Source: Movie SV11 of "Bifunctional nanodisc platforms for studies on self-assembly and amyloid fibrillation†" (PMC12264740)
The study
The authors mix hIAPP, an amyloid-forming peptide linked to type 2 diabetes, with lipid nanodiscs (about 10 nm, DMPC:DMPG 4:1) encircled by either a polymer (PMA) or a peptide (4F), and test how each type affects its aggregation. No cells are filmed.

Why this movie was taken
It is one of three comparable recordings of preformed hIAPP fibrils preincubated without nanodiscs, with 4F-nanodiscs or with PMA-nanodiscs. Here, most likely, aged fibrils were incubated with PMA-nanodiscs for about 24 h, precipitated, resuspended, deposited on mica and imaged by high-speed atomic force microscopy with 5 µM hIAPP monomer added. The identification rests on file order and on the fibrils in view; the no-nanodisc recording (SV9) cannot be excluded. Single panel, no fluorescent marker; the colour scale is presumably height, brighter being taller. Printed clock 0 to 750 s; scale bar 500 nm. The time of monomer addition on this clock is not stated.

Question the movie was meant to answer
What happens to the deposited fibrils, and to the surface around them, over time in the presence of added monomer?

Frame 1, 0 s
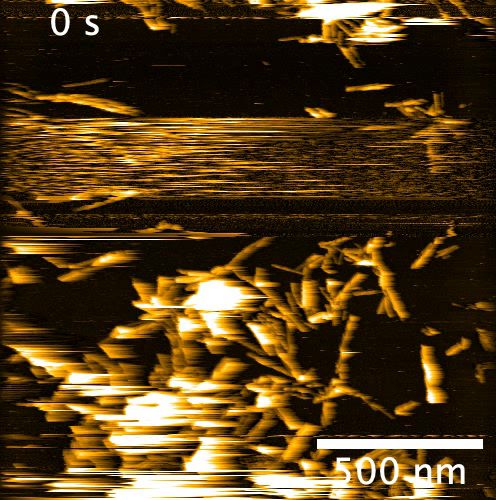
Human amylin is a 37-residue hormone that pancreatic beta cells co-secrete with insulin, and in type 2 diabetes it deposits as amyloid. In the fibrils, peptides stack as cross-beta sheets. Known from other work, free monomers add at fibril ends by copying the exposed fold, while fibril sides can catalyse new nuclei. Anionic lipids such as DMPG attract the cationic peptide and can alter both processes. The experiment asks whether aged fibrils, probably preincubated with PMA-nanodiscs, can still template added monomer. Rods lengthening at their tips would show elongation; new material on open mica would suggest surface assembly or adsorption.

At clock zero the amyloid is already mature and strongly clustered. Straight, stiff rods, mostly about 100–250 nm long, lie crossed or side by side, and they pile into tall aggregates while a few rest alone. Their shortness probably reflects breakage during ageing, precipitation or resuspension, though a nanodisc effect is possible. Lateral association probably thickens many of them, but tip broadening prevents a filament count. The mica between them looks nearly bare, with no obvious carpet of oligomers or new fibrils. Nanodiscs cannot be identified, and the streaked band and tall clumps, where the tip tracked poorly, say nothing reliable about growth.

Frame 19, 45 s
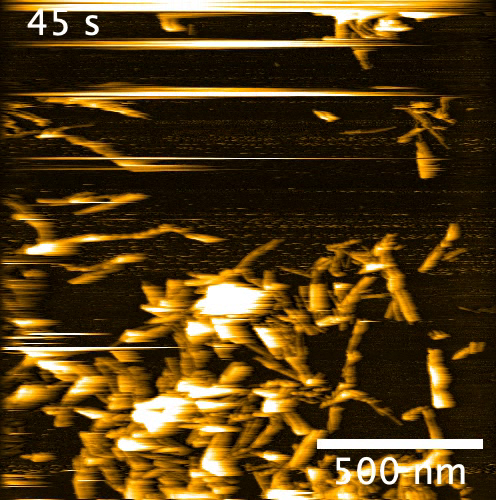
The fibrils stay essentially inert over these 45 s. Allowing for a small drift of the whole field, the isolated rods and exposed tips keep their lengths and angles, so any elongation is below roughly 10–20 nm. Either little monomer has reached them yet or their ends are adding it slowly.

The rods now resolved across the formerly streaked band were almost certainly already there. One assembly beside the main cluster spans over 500 nm, but its kink suggests several short fibrils overlapping end to end.

Near the thick solitary rod, a filament about 100 nm long appears by 15 s and stays put. Because no other tip advances, this is more likely a preformed fibril settling or swinging into place than new growth.

By 45 s, brief dashes pepper the mica along with tall line streaks. They could be loosely bound peptide or oligomers, or disturbance from adding liquid. Tip instability explains them equally well, and no stable surface deposit has formed.

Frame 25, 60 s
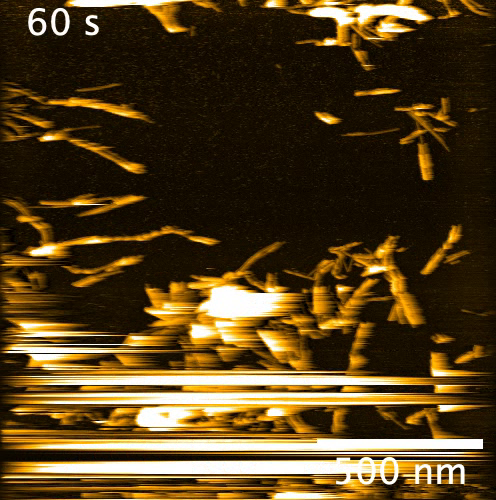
The amyloid still shows no measurable elongation, and the mica stays free of any stable peptide layer. The fine filament beside the small crossed group keeps its length of about 170 nm, and the kinked assembly and the other isolated rods hold their ends and angles. Either monomer is scarce at these ends or adds too slowly to resolve in 15 s; stasis alone cannot say whether PMA-nanodiscs are responsible.

The dashes have almost gone from the open mica. Growing oligomers or a spreading film should have persisted, so the dashes were loosely held material or, more likely, tip instability. The faint grain that remains is too close to noise to call peptide.

Two short fibrils are now visible in the upper area, one about 130 nm long, but both lie where streaks hid the surface at 45 s, so they were probably already deposited. Several rods look slimmer because tracking improved there, while streaks across the lower cluster hide its fibrils; neither indicates disassembly.

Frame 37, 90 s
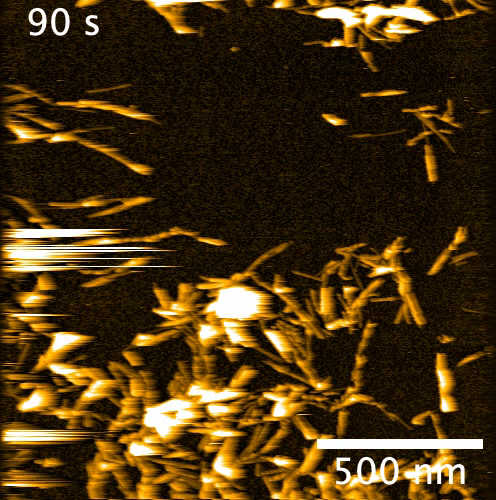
The amyloid again shows no resolvable growth. The fine filament beside the small crossed group stays about 170 nm long, and the solitary rods keep their lengths and angles once a shared drift of about 20 nm is removed. With roughly 10 nm detectable at each tip, these ends are adding monomer slowly, or little has reached them.

With the tip tracking better, the lower cluster resolves by 75 s into a dense mat of short, stiff fibrils, stacked side by side and crossing around tall clumps. It did not assemble in this interval: clumps and rods seen through the streaks at 60 s recur in place, and the mat barely changes from 75 to 90 s. It supports the earlier reading of fragmented, strongly associated fibrils.

A speck about 30 nm across appears on open mica by 90 s. It could be an adsorbed oligomer or fibril fragment, but a single scan cannot establish nucleation. The coarser grain between fibrils is probably noise or height scaling, not a peptide film.

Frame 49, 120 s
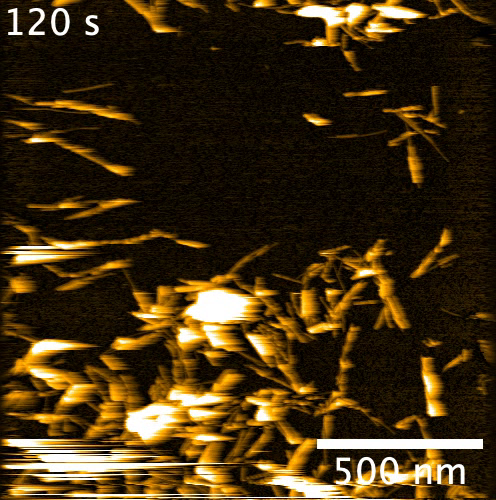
The amyloid now gives the first convincing sign of elongation, and several separate ends start within the same half minute. Relative to its neighbours, and beyond a shared drift of about 55 nm, one rod in the small crossed group extends by roughly 40 nm, partly by 105 s and further by 120 s. The fine filament crossing it reaches about 35 nm farther by 120 s, and the thick rod below the group gains a slim tip of about 15 nm. A thin thread about 70 nm long projects from a fibril fan toward a nearby rod pair; absent at 90 s, it persists from 105 s, though it could be a preformed filament that settled.

The stepwise advance suggests monomer is reaching these ends and copying their cross-beta fold, at about 1–1.5 nm/s at the fastest end. A near-simultaneous start at separate fibrils points to a shared trigger, probably monomer arriving in the field, though the addition time is unknown. The short solitary rod and the kinked assembly do not lengthen measurably, so perhaps only some ends are accessible or competent.

The speck on open mica persists without growing, suggesting an adsorbed particle rather than an active nucleus. The surface remains film-free.

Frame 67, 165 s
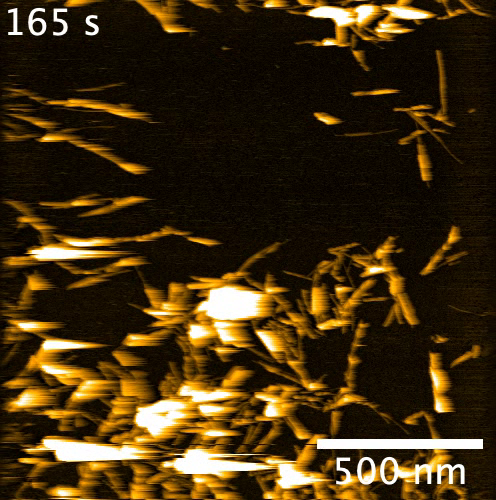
Elongation is now clear but very uneven: one fibril end is adding peptide quickly while others creep or stay quiet. After subtracting a shared drift of about 34 nm, the upright rod in the small crossed group advances by about 55 nm by 135 s and another 50 nm by 150 s, then barely moves by 165 s. Its lower end stays at the crossing, so the rod has not slid. The free tip is probably templating monomer at roughly 3–4 nm/s, about seven 0.47-nm cross-beta layers per second, then pausing. One-ended growth fits fibril polarity, but the other end may simply be blocked.

The separate fine filament beside the group grows a dimmer, slimmer tail of roughly 30 nm from its far end, and a thin filament projects about 45 nm from the fan left of the largest clump, from 135 s onward, growing or settling there. The fine crossing filament gains at most 10–20 nm, while the kinked assembly and the short solitary rod hold their lengths. The speck neither grows nor multiplies and the mica stays bare, so added peptide is visible at existing ends, not as surface nuclei.

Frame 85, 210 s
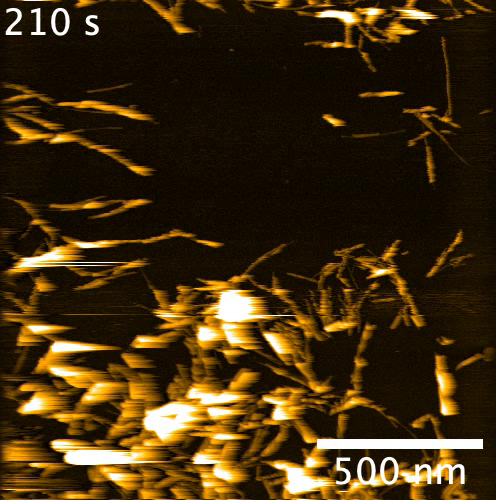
Elongation continues at the same fibril end, now slower, while nearly all other ends stay quiet. Beyond a shared drift of about 20 nm, the upright rod in the small crossed group gains roughly 45 nm over 45 s, with visible advances by 180 and 195 s. Its base stays at the crossing. At about 1 nm/s, the near-stall at 165 s was a pause, not permanent blockage. Stop-and-go growth is known in other amyloids; here a misfolded peptide may cap the tip until it detaches or refolds, though uneven monomer supply is possible.

The fine crossing filament, the separate thin filament and the kinked assembly do not lengthen measurably. If monomer is reaching the growing neighbour, their quiescence more likely reflects blocked or less competent ends than peptide exhaustion.

By 210 s many rods and the largest clump look narrower together while keeping their ends, so tip or tracking changes explain this better than dissolution. The mica remains free of a peptide film, and the speck has not grown.

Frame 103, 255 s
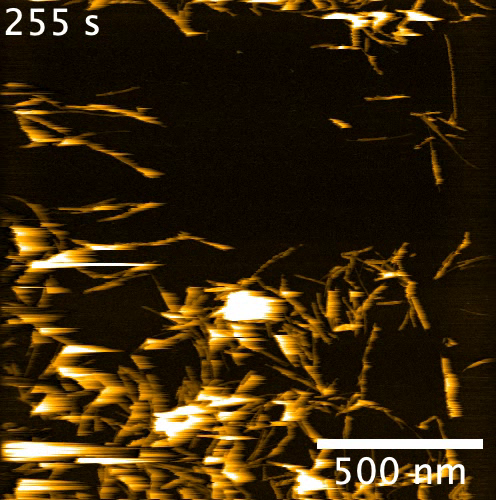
The most active fibril end is slowing: beyond a shared drift of about 20–30 nm, the upright rod in the small crossed group gains only about 15 nm over 45 s, nearly all of it by 225 s. That averages roughly 0.3 nm/s, down from about 1 nm/s and close to the detection limit. Its tip may have paused again on a misfolded peptide, or local monomer may be falling.

A second end may be adding peptide. The thin filament beside the slanting rod pair near the right edge seems to reach about 30 nm farther, though its tip was poorly resolved before. If real, this makes general monomer exhaustion less likely and favours each end switching independently between growing and stalled states. The fine crossing filament and the kinked assembly hold their lengths.

The faint, slightly curved filament on mica below that pair has been readable since the first scans, so it is a preformed fibril rather than a new nucleus. The tall mass at the left margin mostly drifted into view. The speck stays unchanged and no surface film forms.

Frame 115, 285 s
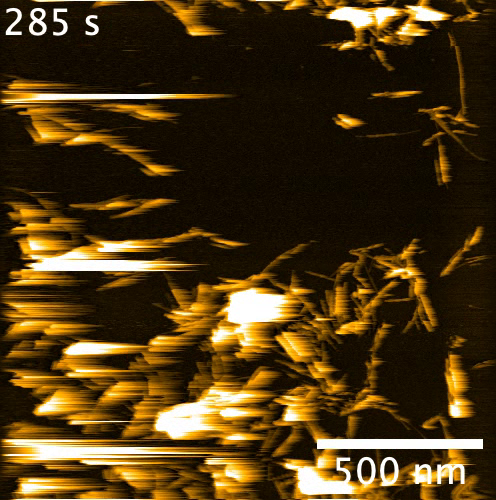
Elongation has stalled within detection. The upright rod in the small crossed group stays near 280 nm long, so its tip is adding less than about 0.3 nm/s, far below its earlier burst. The fine crossing filament, the separate thin filament and the kinked assembly also keep their lengths as the field drifts by roughly 20–45 nm. A misfolded peptide capping the tip or falling local monomer could each explain this; the thin filament beside the slanting pair cannot decide between them, because its end now reaches the image edge.

The fibrils appear to thicken, especially in the left mat from 270 s, but this is probably not lateral amyloid growth. Isolated rods widen too, and several gain parallel companions at a similar offset by 285 s, as a blunted or doubled tip would produce, perhaps after picking up peptide or a fibril fragment. The mica between fibrils still carries no stable peptide film.

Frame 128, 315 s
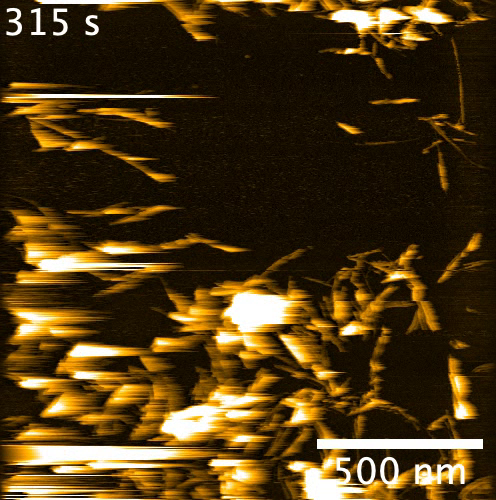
Elongation stays stalled, so the upright rod in the small crossed group has now added no measurable peptide for about a minute. It remains near 280 nm long beyond a shared drift of roughly 20 nm. The fine crossing filament, the separate thin filament and the kinked assembly also keep their lengths. A blocked tip could explain the first, but the general quiet is equally consistent with depleted local monomer or with ends that were never competent.

The apparent thickening does reverse, which strengthens the case against lateral amyloid growth. By 315 s the rod below the crossed group has lost its parallel companion and the short solitary rod looks slim again, while the lower mat, sharper at 300 s, broadens once more. A short horizontal strand joining the forked rods appears within that broadened region, so it needs to persist before it counts as growth. Stable cross-beta fibrils would hardly change this way; an altered tip can. The speck is unchanged, and the mica's finer grain forms no stable film.

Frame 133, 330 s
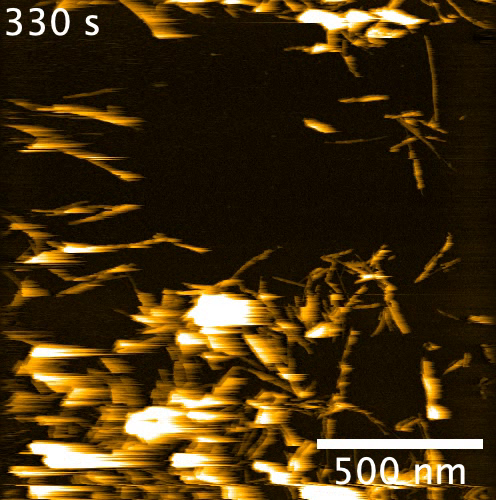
The long fibrils remain stalled: once a large shared drift of roughly 90 nm is removed, the upright rod in the small crossed group stays near 280 nm, and the fine filament crossing it keeps its reach. The thin filament beside the slanting rod pair now lies clear of the image edge, and its free end has not advanced measurably since 315 s. With both recently active ends now quiet, a shared cause such as falling local monomer is possible, though two tips capped independently by misfolded peptide could look the same.

One small site argues against complete exhaustion. A stub on the flank of the upper of the left-hand rods now rises about 15 nm, whereas it was barely detectable at 210 s. It stands across the scan lines, so smearing along them cannot make it; it may be a short fibril end or a nucleus growing from the rod's side.

The short strand joining the forked rods persists, so it is probably a real fibril. The slender filament above the left rods, hidden by a streak at 315 s, was already there in the first scans. The rods at the right margin mostly drifted in. The open mica carries no stable peptide film.

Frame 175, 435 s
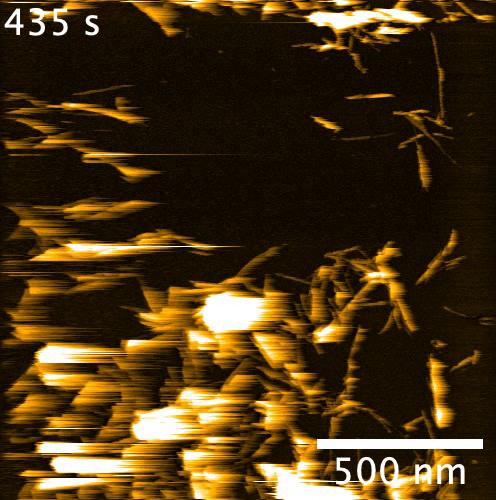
Most fibril ends remain arrested, but slow assembly continues at two other sites. Beyond a shared drift of about 20–25 nm, the free tip of the upright rod gains no measurable length in 105 s, so its net growth is below about 0.1 nm/s, against about seven cross-beta layers per second during its burst. The fine crossing filament, the separate thin filament and the kinked assembly also hold their lengths.

The stub on the flank of the upper left-hand rod advances by about 20 nm, most of it by 420 s, and now stands out as a short upright fibril. It lengthens across the scan direction, which smearing would not imitate. It could have nucleated on the rod's side, as secondary nucleation would, or be the exposed end of a fibril lying beneath. Its advance suggests monomer is still available, so a durable cap now explains the upright rod's arrest somewhat better than local exhaustion.

The upright rod also changes along its side: from 375 s a taller knot about 25–30 nm long sits near mid-length and stays. Peptide or a small fragment has probably attached there.

The left mat's repeated broadening and partial sharpening still argue against lateral growth, and no stable film forms on the open mica.

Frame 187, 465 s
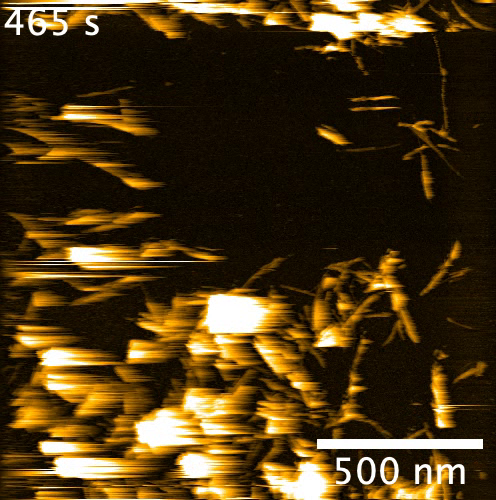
The long fibrils remain stalled, and the two changes that look like growth probably come from the scan. The short solitary rod near the crossed group seems to gain a full-length parallel partner about 30 nm away. However, fibrils and specks above it shift by only about 5–10 nm, while those just below shift by 30–40 nm, so a slip in mid-scan probably recorded the same rod twice. The closer doubling at 450 s also affects neighbouring fibrils, as a doubled tip would.

The same slip stretches the upright rod by roughly 30 nm, leaving no convincing peptide addition at its tip. The crossing filament and the separate thin filament keep their lengths.

The taller knot near the upright rod's mid-length persists while the rest of the rod looks slim again, so the knot is a real deposit or a junction, and the general widening was the tip. The arrest of these ends therefore continues, and the mica carries no stable peptide film.

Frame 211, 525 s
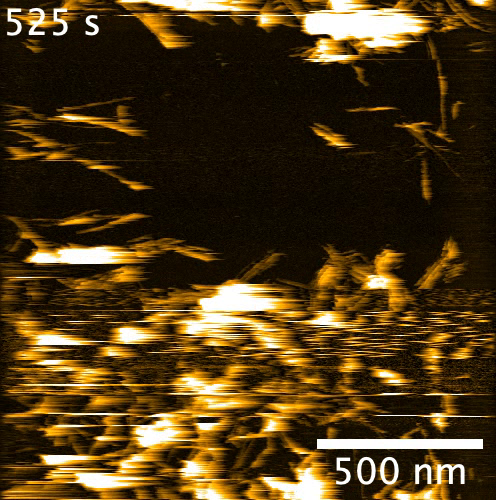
Little changes at the old fibril ends, but new amyloid begins to reach the open mica. A particle about 30 nm long appears beside the upright rod at 480 s, persists through 495 s and reads about 50 nm by 525 s. It could be a settled fragment or a nucleus starting to elongate; its repeated appearance makes a tip duplicate unlikely. In the 525 s scan a tall mass, roughly 100 nm long, also shows through the dashes on mica that was nearly clear beside the thick solitary rod, and it needs a clean scan to be judged.

The upright rod's free tip reads at most about 10 nm farther and now meets the edge of a broadened aggregate, so renewed templating there is unproven. The fine crossing filament and the kinked assembly keep their lengths.

From 480 to 510 s the left mat sharpens back into separate, slim fibrils and the short solitary rod is single again. This supports the earlier reading of repeat scanning and a changing tip, not lateral growth. By 525 s dense dashes break up the lower mat within one scan. Lost tip tracking, perhaps from loose peptide or a fragment, explains this better than dissolution. Fading of the thin filament below the short rods is equally ambiguous.

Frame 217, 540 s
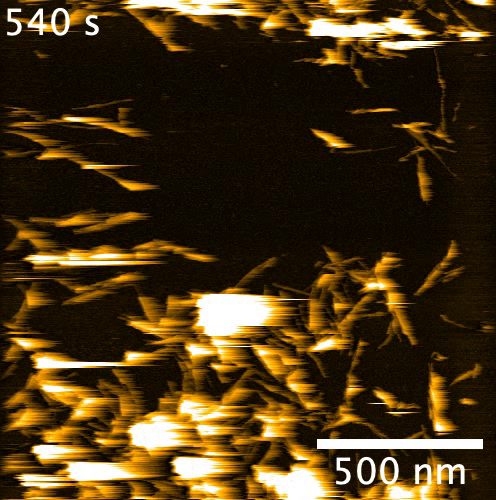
The amyloid has not dissolved, and fresh fibril material has settled on the mica. Within one scan the lower mat returns as separate, stiff, crossing rods, and the dashes vanish. Cross-beta fibrils could hardly disassemble and rebuild that fast, so the disruption at 525 s was lost tip tracking, perhaps cleared when the tip shed loose peptide. The thin filament below the short rods also reappears at about 170–180 nm, so it had not disassembled.

The tall mass glimpsed beside the thick solitary rod is now resolved as a short bundle, over 100 nm long, on mica that was nearly clear in the sharp scans before. Something that large arriving within about two scans did not grow there monomer by monomer; it was probably a preformed fragment that settled from solution or was carried by the tip.

The upright rod shows no confirmed gain, although streaks from the neighbouring aggregate could hide its tip. The particle beside it persists as a slim strand about 50 nm long, which fits a small fibril but does not prove nucleation. The side branch at the crossed group keeps the length it had in the last sharp scans.

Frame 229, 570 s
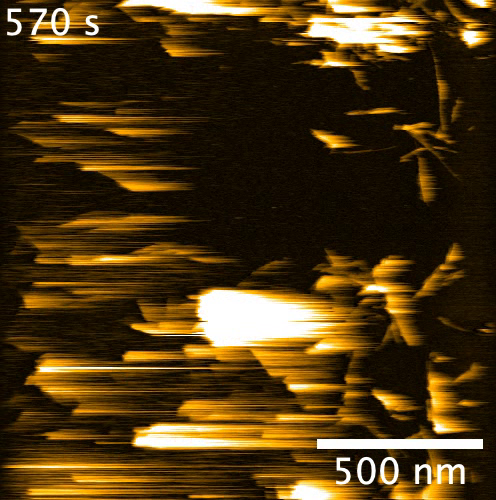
The mat and largest clump seem to swell, but this is not assembly; the readable change is a faint new tip at one small rod. From 555 s the fibrils on the left smear along the scan direction, and by 570 s much of the mat has merged into streaks. The largest clump reaches over 100 nm farther on that same side while its opposite edge stays put. Added peptide would have no reason to follow the scan axis, so poor tip tracking, perhaps worsened by loose peptide, is more likely, and the hidden fibrils cannot be judged.

The small crossed group stays readable. The short solitary rod beside it shows a dim, slim extension of roughly 15 nm by 555 s and 30 nm by 570 s. It is thinner than its parent and could be new templated growth, but it too lies along the scan axis and needs a sharper scan. The small strand beside the upright rod reads about 70 nm, longer than at 540 s, under the same caution.

The upright rod and the side branch do not clearly lengthen. The bundle that settled beside the thick solitary rod remains in place. The readable mica shows no stable peptide film.

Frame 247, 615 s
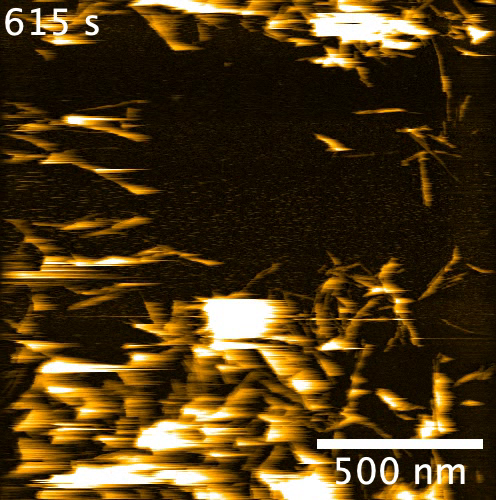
Recovery of the view now confirms slow new elongation, at an end that was quiet for over nine minutes. In the sharp scan at 585 s the short solitary rod near the crossed group still carries its slim extension, so smearing did not create it, and by 615 s the tip lies about 50–55 nm beyond the old rod end, advancing at roughly 0.5 nm/s. The strand beside the upright rod also lengthens, from about 70 to 90 nm, mostly across the scan direction. Monomer is therefore probably still available.

The upright rod meanwhile stays near 280–290 nm, with no measurable net growth since 285 s. Because another end grows nearby, a durable cap or obstruction by the tall aggregate explains its arrest better than local exhaustion. The crossing filament and kinked assembly do not lengthen.

The left-hand rods and lower mat reappear at their old positions, and the largest clump loses its one-sided extension, so that swelling was poor tip tracking. The mat blurs again by 615 s. A tall deposit now sits at the foot of the thick solitary rod, probably a settled or displaced fragment. Fine specks on the mica need to persist before they suggest adsorbed peptide.

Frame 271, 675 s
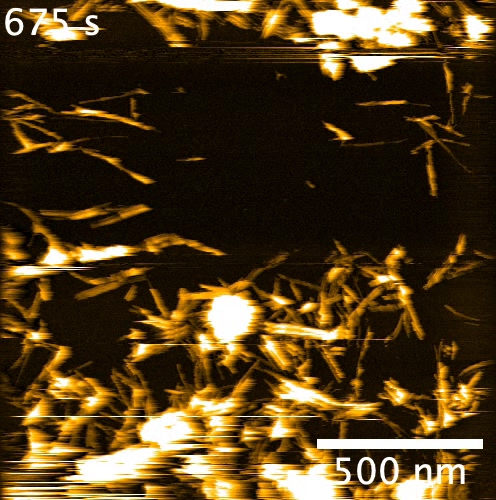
Large pieces of amyloid arrive on the surface while one slim tip keeps growing. By 630 s a tall mass over 100 nm long hangs below the upper aggregate and stays. A straight bundle right of the largest clump is there by 645 s, a curved bundle about 300 nm long joins the lower mat by 675 s, and crossing fibrils gather around the thick solitary rod. Sharp scans near 210 and 500 s show none of these, so they are new to the area rather than newly resolved. Their sudden arrival at full size fits settling from solution or displacement by the tip, not elongation.

The slim extension of the short solitary rod gains only about 10 nm more, so its tip is slowing. The crossing filament and kinked assembly keep their lengths, and streaks hide the upright rod's tip at 675 s.

A particle appears on bare mica between the fibril groups by 630 s and by 675 s resembles a thin filament about 80–90 nm long. It could be a nucleus elongating, but a settled fragment is at least as likely, and its alignment with the scan axis may exaggerate its length. A second particle, about 30 nm, persists from 645 s without clear growth. The fine specks seen at 615 s vanish, so they were not a peptide film.

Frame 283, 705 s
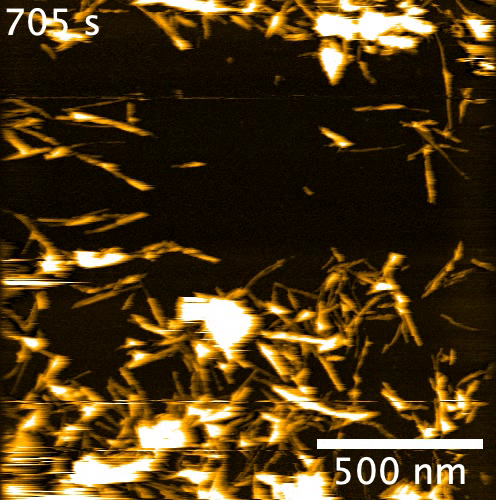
The newly arrived amyloid stays put, and templating at old ends is slow or absent. The two long bundles near the largest clump and the crossing fibrils around the thick solitary rod persist as distinct, slim rods in sharper scans, so they are real material on the surface, probably settled or displaced fragments.

The upright rod's far end is readable again and spans about 280–290 nm, no longer than before, so its arrest holds. The slim extension of the short solitary rod creeps forward by a few nanometres, slower than its earlier 0.5 nm/s. The crossing filament and kinked assembly keep their lengths.

The thin filament on open mica persists and now spans about 100 nm. Relative to a shared drift of about 20–25 nm, one end reaches perhaps 15 nm farther. Slow elongation fits, but so does smearing along the scan axis. The nearby 30-nm particle does not grow.

The largest clump's abrupt, straight-edged extension is probably a tracking failure, although displaced loose material is possible.

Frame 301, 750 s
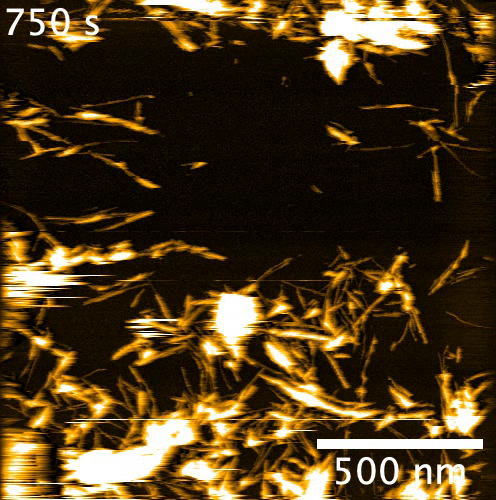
The amyloid ends the recording intact, with slow elongation still visible at an end of the crossed group while the upright rod stays stalled near 285 nm. The side branch of the group lengthens step by step, at 720, 735 and 750 s, by about 30 nm in all. That is roughly 0.7 nm/s, and three successive scans make a tip flicker unlikely, though the new part is dim. The slim extension of the short solitary rod holds and gains perhaps 10 nm, ending about 75 nm beyond the old rod end. Both suggest that some monomer and some competent ends remain after 12 minutes.

The thin filament on open mica reads about 75–80 nm, so its earlier apparent lengthening was probably scan-axis smearing rather than templating. The 30-nm particle is unchanged and the mica still carries no peptide film.

The largest clump loses its straight-edged extension by 720 s, confirming poor tracking. Amyloid keeps piling up around the thick solitary rod, probably by settling or displacement.

Overall, aged fibrils grew at a few existing ends, in one fast early burst and several slow episodes at different times. That staggered pattern fits ends switching on and off independently, but this movie alone cannot assign a nanodisc effect.

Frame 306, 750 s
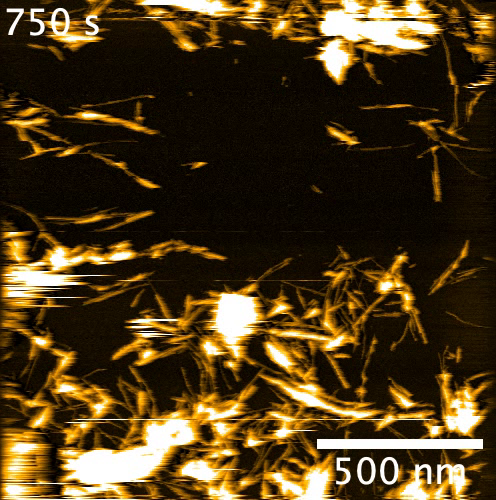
The amyloid shows no change here because no new scan was recorded: the clock stays at 750 s, and every fibril, streak and clump repeats exactly, including scan noise that would differ in a fresh pass. This stillness is therefore not evidence that elongation has stopped.

The branch at the crossed group was still advancing in the last three scans, so its final length is where the recording ends, not a plateau. The material piled around the thick solitary rod at lower right is likewise left part-way, and settling and displacement by the tip remain possible.

The conclusion stands: a few ends of these aged fibrils probably added peptide, one in a fast early burst and others slowly and later, with no surface film forming. Because some ends grew while the upright rod was stalled, capping or obstruction of its tip is more likely than general monomer exhaustion. Whether nanodiscs played any part would need the companion recordings.

